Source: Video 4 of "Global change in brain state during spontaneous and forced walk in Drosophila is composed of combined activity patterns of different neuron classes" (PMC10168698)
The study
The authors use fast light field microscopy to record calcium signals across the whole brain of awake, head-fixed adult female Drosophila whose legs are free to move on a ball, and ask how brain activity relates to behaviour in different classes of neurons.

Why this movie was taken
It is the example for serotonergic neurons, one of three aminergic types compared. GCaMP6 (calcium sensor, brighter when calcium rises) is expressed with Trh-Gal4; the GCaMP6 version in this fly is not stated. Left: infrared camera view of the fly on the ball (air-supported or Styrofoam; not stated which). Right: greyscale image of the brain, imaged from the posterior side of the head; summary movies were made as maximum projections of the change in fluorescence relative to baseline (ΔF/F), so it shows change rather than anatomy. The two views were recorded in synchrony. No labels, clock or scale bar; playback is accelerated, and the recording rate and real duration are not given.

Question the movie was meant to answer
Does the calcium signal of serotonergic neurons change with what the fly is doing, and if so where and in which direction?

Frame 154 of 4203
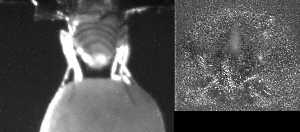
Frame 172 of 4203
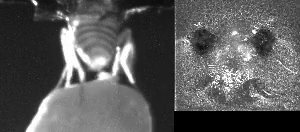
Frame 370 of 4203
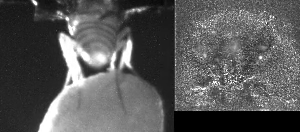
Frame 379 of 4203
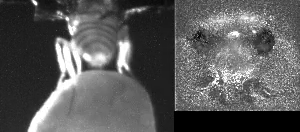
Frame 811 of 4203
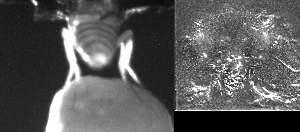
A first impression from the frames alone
Lateral serotonergic calcium starts to fall before the legs visibly move. Frames show: at 154 and 370 the earlier rise has gone with legs unchanged, and at 3664 one region is already below baseline in the held pose while by 3673 both are dark in a new stance. My notes found a prior decline at 13 of 18 onsets, more than in matched still periods. Inference: serotonergic release may be withdrawn in preparation for movement, and that withdrawal could permit movement. A natural burst decay, hidden front-leg or proboscis movement, or camera offset could give the same order.

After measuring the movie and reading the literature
Lateral serotonin-cell calcium dips slightly before legs move
In one fly, calcium in serotonin cells on both sides of the brain fell a little more than expected just before 15 of 18 visible leg movements, but only 12 or 13 of 18 once tiny movements were accounted for, most of the fall came with the movement, and the paper already plots such an early slope, so a preparatory withdrawal of serotonin is not shown.

First, what speaks against the claim. When pre-onset micro-motion is matched, the early lateral fall is seen at 12 of 18 onsets (13 of 18 over two steps), p about 0.056. The eight quietest onsets show no significant lead (5 of 8, p=0.42), and the central region changes early as well, at 16 of 18 onsets. A lateral fall hardly predicts movement, 27% against 21%. All of this is one fly in one movie; the paper's other movies contain no Trh fly to repeat it in.

What is seen: the two lateral spots, probably the AVLP, are bright at rest and go dark when this fly moves; a central region does the reverse. In Videos 2 and 3, of other aminergic cells, the same areas brighten with leg motion, so the darkening is not a general imaging effect of walking. Most of the fall, about 43 grey levels, comes in the step where movement starts (17 of 18 onsets). Before that step there is a smaller excess fall of about 13 levels at 15 of 18 onsets (p=0.007) when matched for level, time at rest, slope and time since peak, so burst decay does not fully explain it. Raw counts are unimpressive: 12 of 18, or 9 of 18 over two steps, against 52-58% of control periods. Of the named cases, 361-369 is the clearest; at 153 the signal has only partly faded; before 3673 the dip comes three steps early and then holds.

Pre-onset rest contains 2.6 to 3.8 times the micro-motion of other rest, and front legs and proboscis are out of view. Undetected movement is therefore my leading explanation, but it is inferred: visible micro-motion does not remove the regression effect or the central lead. A whole-step camera offset is unlikely.

The paper states that serotonergic AVLP activity is inhibited in walk and that AVLPshell falls as soon as walk starts; that component is nearly flat before onset. Figure 6 supplement 2C nevertheless shows the Trh AVLP average sloping down in the preceding second. AVLP is also negative in forced walk, apparently more so, so voluntary preparation is not needed for it. Figure 4 and its supplement were not opened.

Untested: serotonin release, causation, hidden limbs, other flies. Verdict: a modest early fall is partly confirmed in one fly; that it prepares or permits movement is unsupported; the main effect is published and the early slope already plotted.

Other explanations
1. True pre-movement decline, part of a brain-wide pre-walk change. For: matched excess 15/18, p=0.007; residual OLS effect; Figure 6 supplement 2C AVLP slopes down before walk; the Kalman filter, if causal as usual (inference), would delay rather than advance the signal. Against: 12-13/18, p about 0.056 with micro-motion matched; quiet onsets null; AVLPshell nearly flat from -0.5 s until about onset; poor prediction. About 22%.
2. Ordinary fluctuation or burst decay. For: control still periods fall 52-58% of the time; significance depends on definition; several tests, uncorrected; one fly. Against: matching for level, slope and time since peak leaves 15/18. About 20%.
3. Camera offset. Against: cameras were triggered together (Methods); brain-side edge motion jumps in the same step as the legs (25.2 to 27.4). Less clean: before onset it was already slightly above control (25.2-25.7 against 24.7), which also fits small hidden movement. Offsets under 8 frames cannot be excluded. About 3%.
4. Permissive serotonin withdrawal enabling movement (first reader's inference). Not tested; stronger forced-walk inhibition does not favour it. A special case of rival 1, under 5%.

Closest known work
Nearest, opened: PMC10168698 (the source). Same: Trh neurons, AVLP, fall with walk, and a plotted pre-onset slope. Different: its text puts the fall at walk start. Left as new: only the matched-control count within one fly (15/18, or 12-13/18 with micro-motion) and the early central change alongside it.
PMC6395010 (opened, passages): TH and TH/DDC signals rise with walk; passages read give no Trh-specific result or pre-onset fall.
PMC5308893 (opened, abstract passage): activating mouse dorsal raphe serotonin neurons suppresses locomotion within about 1 s; a manipulation, not a natural decline before movement.
Not opened, search abstracts only: PMC13384494 (zebrafish raphe activation induces quiescence), PMC10665817 (mouse lateral hypothalamic outputs rise before movement), PMC10076225 (fly ascending neurons carry self-motion to the brain).

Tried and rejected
Stillness threshold 1.5% left only 5 onsets. Opening Video 4 again for denser sampling was refused. Raw fall counts rejected as evidence because controls fall almost as often. Display drift: the background corner shows no pre-onset change. Heavy clipping: under 2% of left-disk pixels at either limit; right disk not checked, and its peaks approach saturation. Cross-correlation does not show a lead; both signals are broad, so it is weak either way. Superior region: no pre-onset change. Limits: frame rate of this clip unknown; many thresholds and windows without multiple-test correction; control periods overlap; pixel noise correlated across samples (0.34 at one step); whether frames between samples show earlier leg motion is unknown.

